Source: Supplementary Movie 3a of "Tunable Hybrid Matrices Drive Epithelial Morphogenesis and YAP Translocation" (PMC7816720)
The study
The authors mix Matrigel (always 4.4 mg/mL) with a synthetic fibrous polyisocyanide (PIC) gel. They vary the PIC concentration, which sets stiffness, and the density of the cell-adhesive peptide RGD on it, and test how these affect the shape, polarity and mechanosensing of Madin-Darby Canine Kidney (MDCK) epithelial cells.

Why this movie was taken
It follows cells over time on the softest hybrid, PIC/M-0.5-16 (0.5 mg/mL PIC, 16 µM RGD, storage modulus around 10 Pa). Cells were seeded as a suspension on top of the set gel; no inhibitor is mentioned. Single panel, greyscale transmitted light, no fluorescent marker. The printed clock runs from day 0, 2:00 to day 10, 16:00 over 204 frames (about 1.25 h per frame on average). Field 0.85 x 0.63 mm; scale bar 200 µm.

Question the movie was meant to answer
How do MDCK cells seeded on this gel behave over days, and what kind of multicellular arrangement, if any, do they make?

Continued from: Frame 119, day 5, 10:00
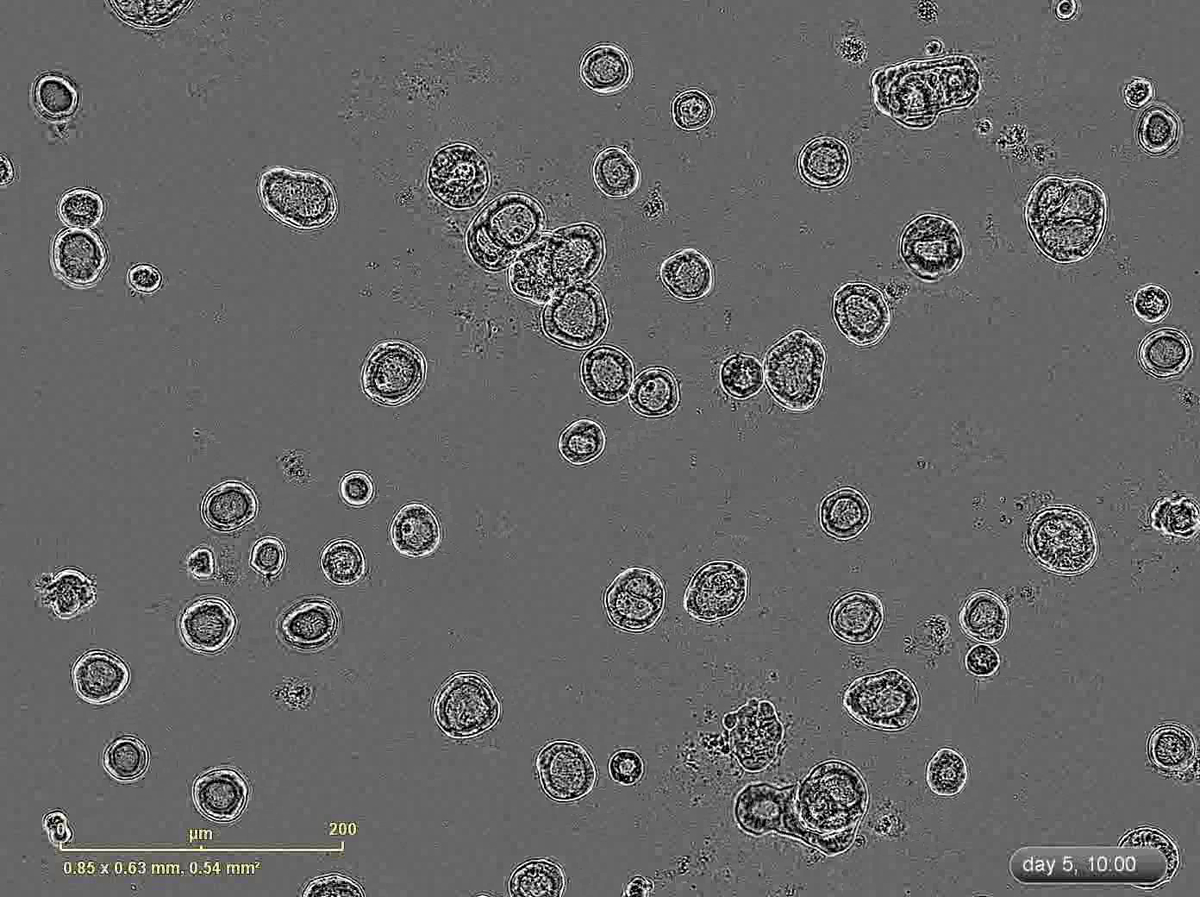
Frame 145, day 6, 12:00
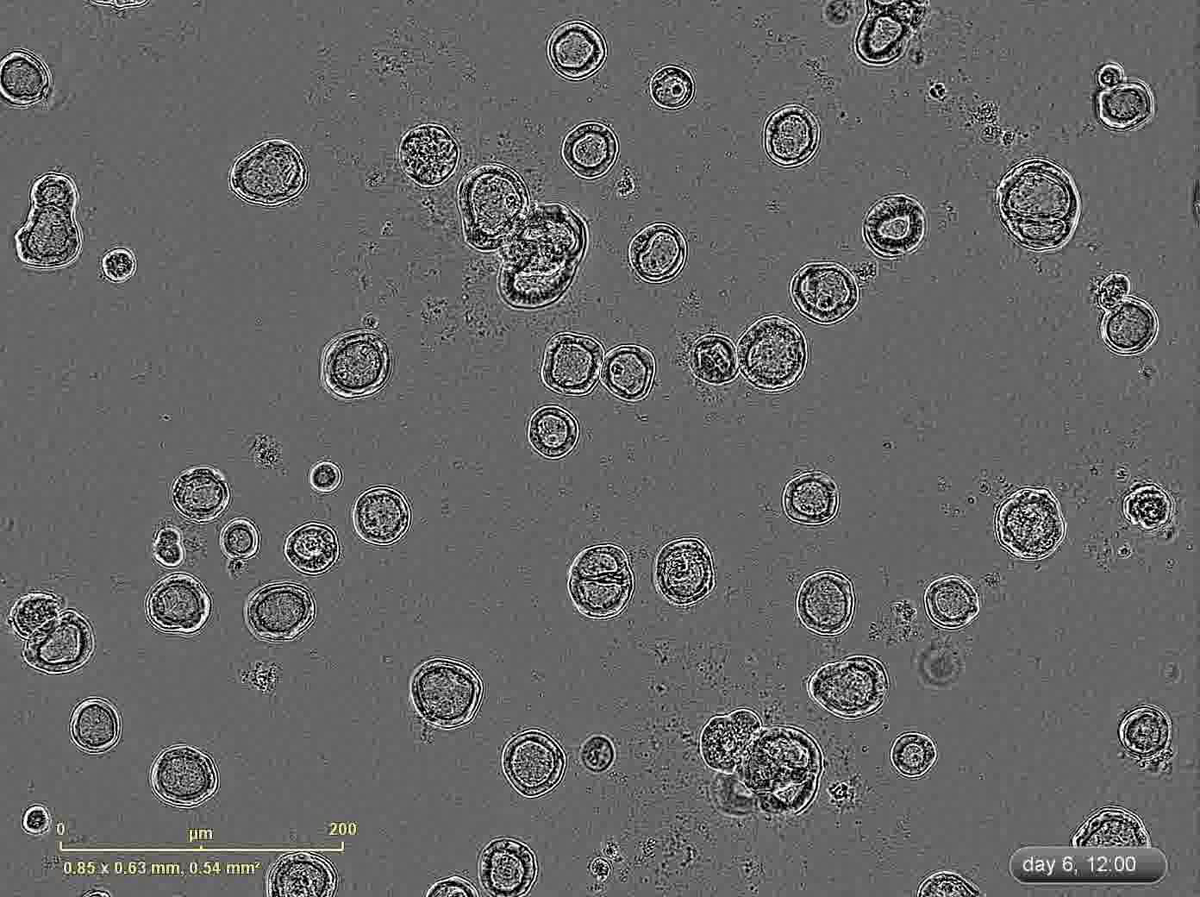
Cell aggregates are still contracting and fusing, with joining fast and rounding slow. Within four hours the granular cluster hauled in the cyst below it, away from a neighbouring pair, yet 22 hours later the mass remains lobed. The adjoining two-lobed body became one oval cyst by 19:00. Actomyosin pulling through new junctions would explain the quick phase; rearranging polarised layers probably limits the slow one.

The grape-like mass joined the lowest cluster by 19:00 and has become more compact, so enough of its cells are alive and adhesive to attach. A smooth pair at the left, which met only around 10:00 on day 5, shared a waisted outline by about 4:00 on day 6, so smooth cysts can also join within a day of contact. Two other touching pairs remain separate.

Another ragged body moved toward a smooth cyst and now abuts it. The upper-right aggregate turned and moved partly out of the field, and the smaller cyst it had covered came out beneath it as a smooth lobe with its own compartment: it had been overridden and attached, not absorbed. Raggedness thus goes with motility, but overlap can imitate fusion. Lumens still lag: the large right-hand cyst has rounded but keeps its partition. No sheet has formed.

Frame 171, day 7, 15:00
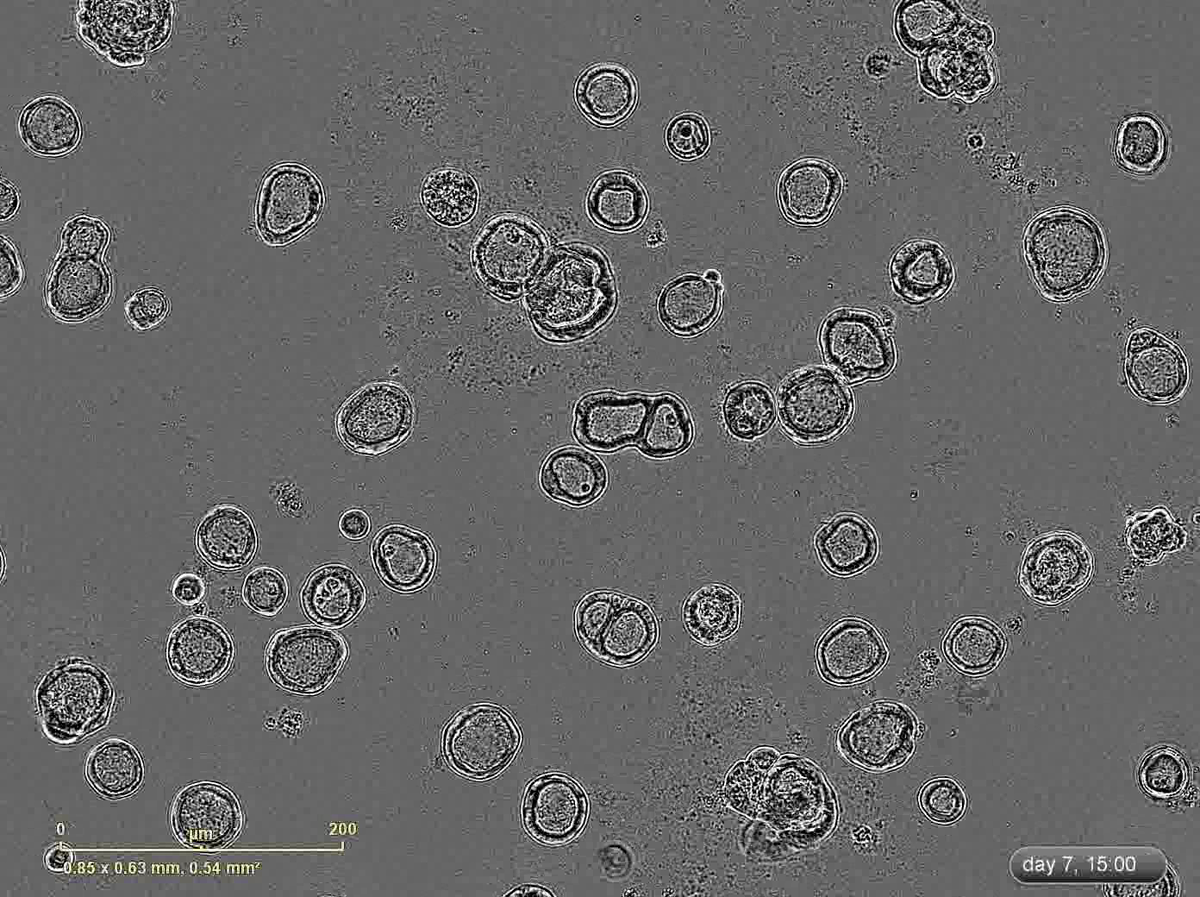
The cysts are still coalescing, and they now show how abruptly a long contact can turn into fusion. The central pair, in contact since early day 4, stayed two round bodies until 10:00 on day 7. By 15:00 they shared one waisted outline with a flat septum between two compartments, so this long-lived boundary was a delay. Perhaps a local break in the basement membrane exposed E-cadherin, letting junctions zip up in hours.

Later steps vary widely. The large right-hand cyst lost its partition by 16:00 on day 6, consistent with its lumens joining, whereas the left pair remains waisted and one two-compartment cyst has kept its septum, now oblique. At the lower left, the ragged body slid onto its smooth neighbour and they shared one outline by about 21:00 on day 6. Curved borders stayed nested inside it, and a bulge now shows on the far side, so the ragged body may be crossing over or under the cyst rather than fusing with it. The central granular mass has rounded, and the small satellites of two right-hand cysts appear absorbed. Another cyst now abuts the remaining separate pair. No sheet has formed.

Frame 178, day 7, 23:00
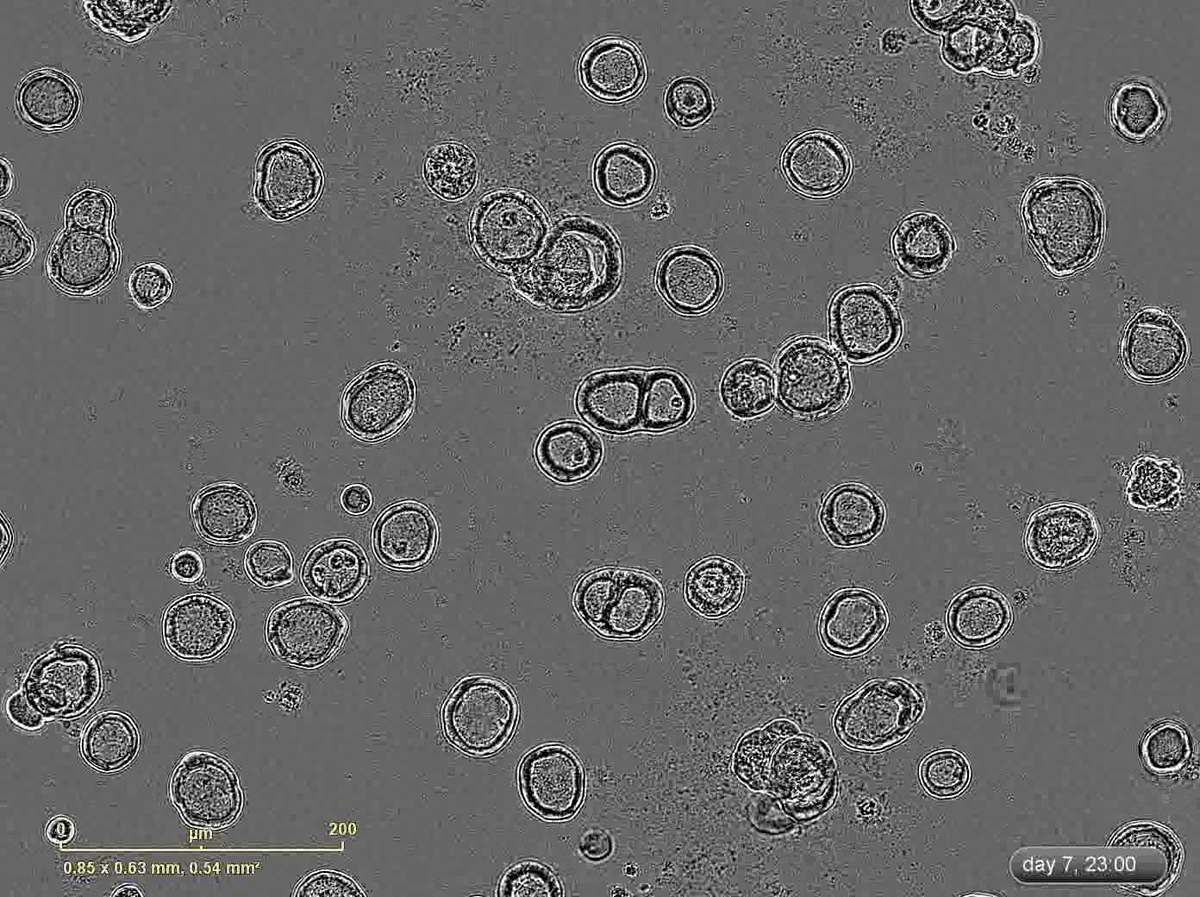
The cysts mostly spend these eight hours reshaping bodies that have already joined rather than starting new fusions. The central pair, fused at 15:00, keeps its septum and both compartments, but its waist has become shallower and the larger compartment has rounded. This fits shared cortical tension smoothing the outer layer early, while the double wall between lumens must still be removed by rearrangement or cell loss. The oblique septum in the two-compartment cyst and the waist of the left pair also persist.

At the lower left, the bulge became a rounded lobe by 19:00 and stands out clearly at 23:00. The ragged body has probably passed across the smooth cyst and emerged on the other side, still attached, though renewed budding is possible.

The tiny bud on one round cyst was gone by 16:00, after being visible only at 15:00, so a bleb, a shed cell or passing debris explains it better than lasting growth. The upper-right ragged aggregate shifted sideways and exposed its lobes, while the three-cyst chain remains separate, again linking motility to irregular epithelium.

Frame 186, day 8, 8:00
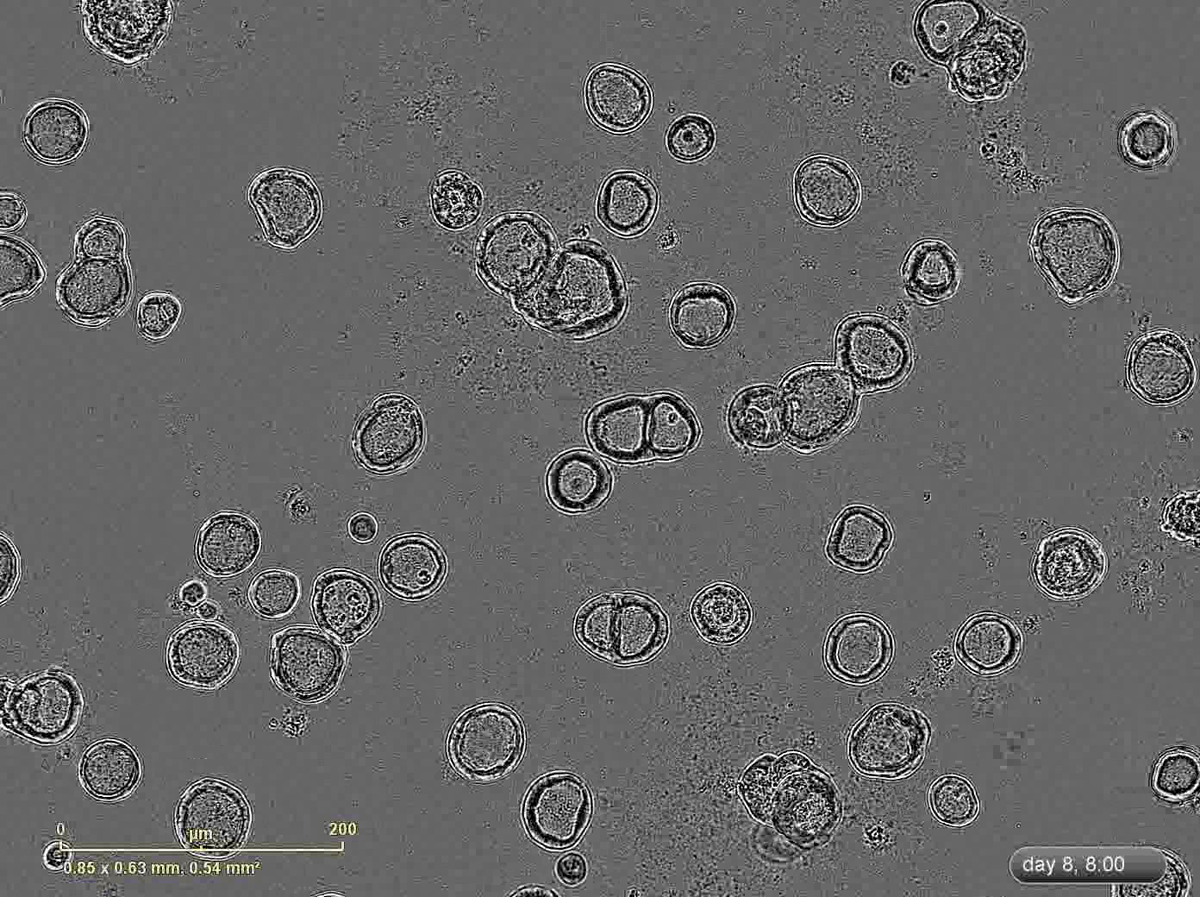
The cyst chain is tightening at the end where a subdivided cyst meets its larger neighbour. These two were still distinct round bodies at 0:00; by 3:00 the smaller one had flattened against the larger, and they now share a waisted outline, while the third cyst keeps its border. A wall still separates them, so this may be early fusion or only a broad contact. The smaller cyst appears to be the later arrival at this broad contact, and its disordered interior may have left E-cadherin accessible at its surface. At the lower left, another cyst with several small compartments has come to touch the larger cyst beside it.

Elsewhere, contraction continues. The upper-right aggregate has gathered its ragged lobes into one mass beside a smooth cyst, and the lobed oval body at the lower right has rounded. Septa still lag: the central pair keeps both compartments, and the oblique septum in the other cyst now runs upright, perhaps because that cyst turned.

One very small body became two rounded pieces by 2:00, possibly by division or fragmentation. The ragged body at the right edge crept outward by roughly 20 µm past stationary smooth cysts. No sheet has formed.

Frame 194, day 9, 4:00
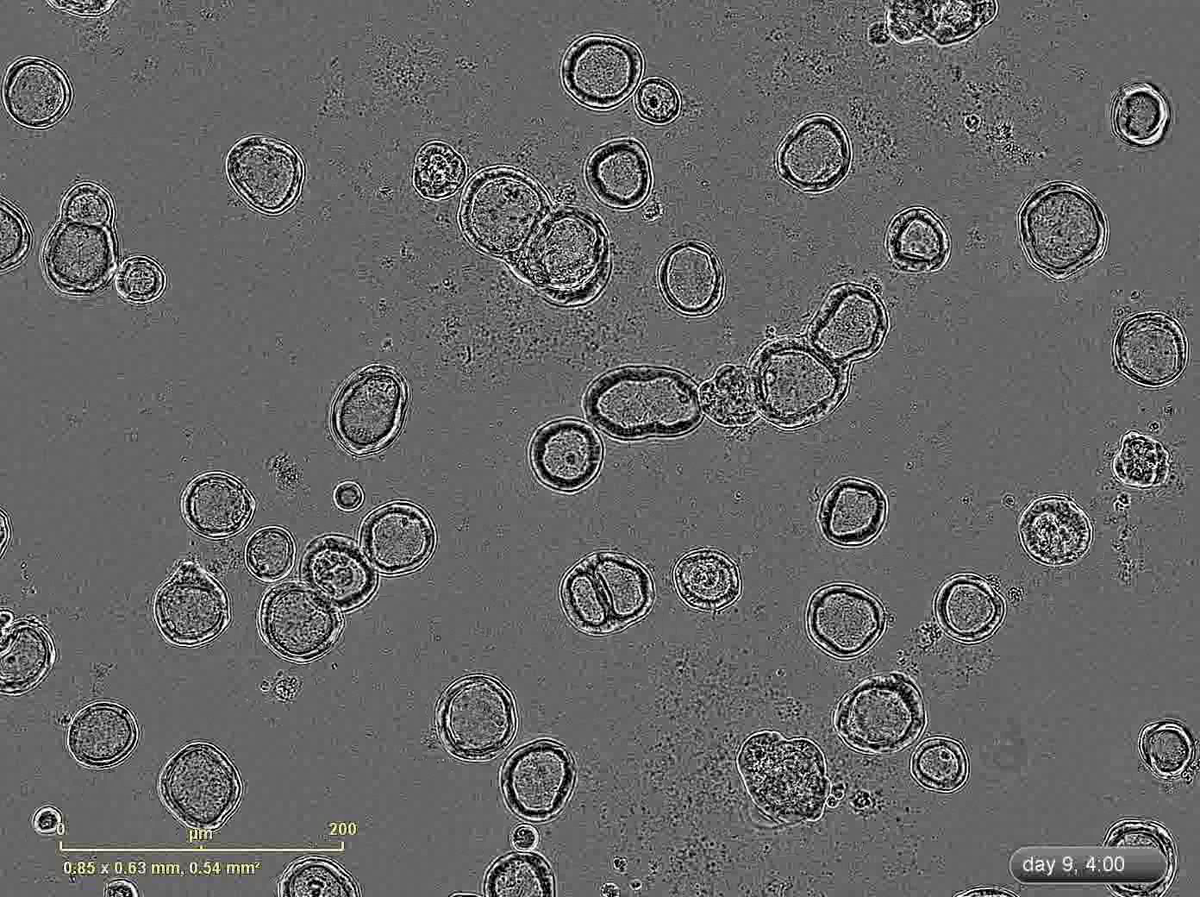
The central pair has completed its fusion: its septum is intact at 18:00 and gone by 21:00, leaving one elongated compartment. Roughly 30 hours thus separate outer joining from loss of the wall, yet removing the wall took at most three. In other MDCK cysts, rising fluid pressure drives neighbouring lumens together (PMC12238380); here the cells probably retracted or intercalated once the wall was breached. Rounding remains slow, as a slight waist persists. The other cyst's septum persists.

In the chain, the subdivided cyst lost its broad waist with the larger one. It turned granular, shrank by 21:00 and is now a small lobed mass touching both its larger partner and the central cyst. Its lumens may have collapsed, with cells dying, passing into the partner or simply rounding up; this view cannot distinguish them.

Elsewhere, the lobed lower-right aggregate compacted into one granular mass with fragments beside it. At the lower left, tiny bodies joined a smooth cyst, leaving a pointed cap, and the cyst with several compartments now touches two larger neighbours. The ragged right-edge body crept back inward, confirming its motility. No sheet has formed.

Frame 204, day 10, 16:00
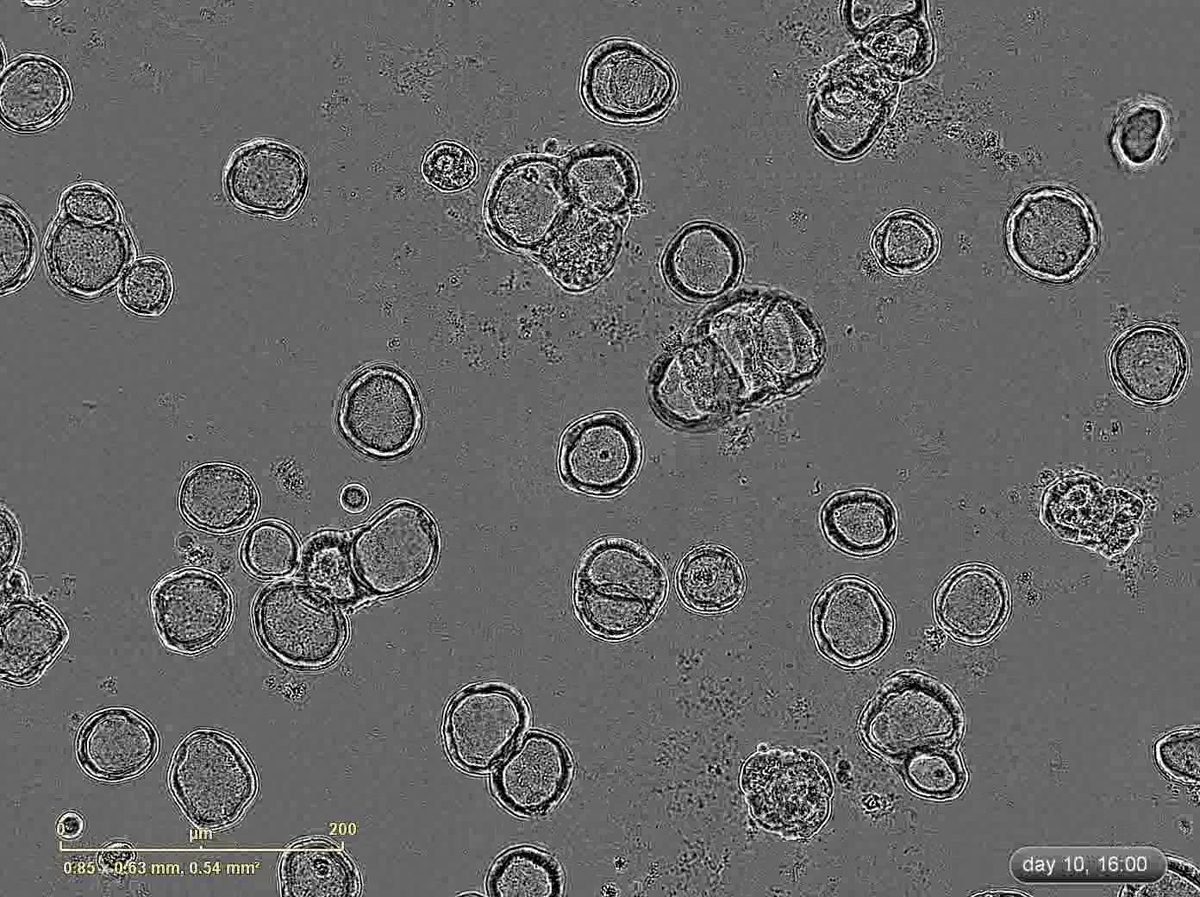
The chain has contracted into one multicompartment cyst aggregate, with its granular body acting as the connector. By 9:00 that body had spread along its larger partner and bridged to the central cyst; by 4:00 on day 10 the chain had folded together, and several lumen-like compartments now sit behind shared walls. Many granular cells evidently stayed adhesive, and probably pulled through actomyosin.

The same pattern recurs elsewhere. At the lower left, the cyst with several compartments became a small, dense connector by 4:00, drawing one large neighbour into a pear shape pointing at it, and that neighbour has since filled out again. At the right, the ragged body and its smooth-edged neighbour became one granular mass by 4:00. The upper-right aggregate extended to a smooth cyst and joined it by 16:00. In the upper-left pair, which a third cyst had joined, one member turned granular by 7:00. Losing epithelial order thus seems to promote merging, although two smooth cysts above it also fused.

The other two-compartment cyst keeps its septum, now visibly two layers with a narrow space between them, and the left pair keeps its wall too. Many single cysts remain round. After ten days, this very soft gel supports lumen-bearing cysts and their coalescence, without a sheet.

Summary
MDCK cells on this roughly 10 Pa gel favoured cell-cell cohesion over spreading, probably because the matrix resisted integrin traction too weakly. Single round cells (day 0, 2:00) drew touching neighbours into compact bodies by day 1, while isolated cells enlarged, probably by division. By day 3, 18:00 many spheroids had a central compartment ringed by cells, probably a lumen. Some small bodies broke into granules.

The number of separate bodies fell from about 90 to about 50 by day 3, 18:00, stayed near 52 through most of day 4, then fell to about 35 by day 8. The later fusions often involved aggregates that had become ragged and motile, though some smooth cysts also joined. Outer junctions fused first and lumens later: the central pair shared an outline by day 7, 15:00 but kept its septum until day 8, 18:00–21:00. Most single cysts grew from about 35 µm across on day 3 to roughly 50–65 µm by day 10, with one wide compartment behind a thin wall, while a few small bodies hardly grew. Growth probably combined proliferation with fluid secretion. By day 10, 16:00 the chain had folded into one multicompartment body.

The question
On this gel the cells make separate, mostly round, hollow-looking cysts, which enlarge and repeatedly coalesce; they do not form a sheet. The movie answers the arrangement question clearly: day 0, 2:00 shows unspread single cells, day 3, 18:00 shows cysts with central compartments, and day 10, 16:00 shows large thin-walled cysts beside joined, multicompartment bodies. The study's confocal stack of cysts on this gel shows nuclei in a single layer around a dark centre, which supports real lumens. In its companion movie, on the gel with four times more PIC and the same RGD concentration, cells spread into a nearly continuous sheet by about day 3, 10:00.

It answers the mechanism only partly. Transmitted light cannot show which surface is apical, prove that compartments are fluid-filled, separate division from merging in every body, or always tell fusion from overlap in depth. The two movies link the outcome to PIC concentration, but one field of each cannot separate stiffness from fibre density or ligand spacing.

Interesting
1. Cysts often turned granular before merging, as in the chain by day 8, 21:00 and the lower-left group by day 10, 4:00. Cells may lose or invert polarity and expose adhesive surfaces, although injury is possible. At least one ragged body covered a smooth cyst that later reappeared intact, so shared outlines can mislead. Moderately sure of the association, unsure of the cause. Image podocalyxin, E-cadherin, laminin and a caspase reporter live in 3D.

2. Removing the septum took at most three hours after about 30 hours of waiting, suggesting a breach followed by rapid retraction. In other MDCK cysts, luminal pressure drives lumen fusion (PMC12238380). Yet one two-compartment cyst kept its wall for about a week, and the left pair kept theirs from day 6, both to the end. Confident of these times, unsure what sets them. Image membranes and ZO-1 in 3D, then cut septa by laser, change luminal pressure or inhibit myosin.

3. Smooth cysts could touch for days, then join within hours, while the left pair joined within a day of contact. A basement membrane, or an apical surface facing outward as in suspended MDCK cysts, might block E-cadherin contact. The delay is clear in the central pair; the barrier is a guess. Stain laminin and podocalyxin at contacts, and test whether local laminin digestion or E-cadherin blocking antibody changes the timing.

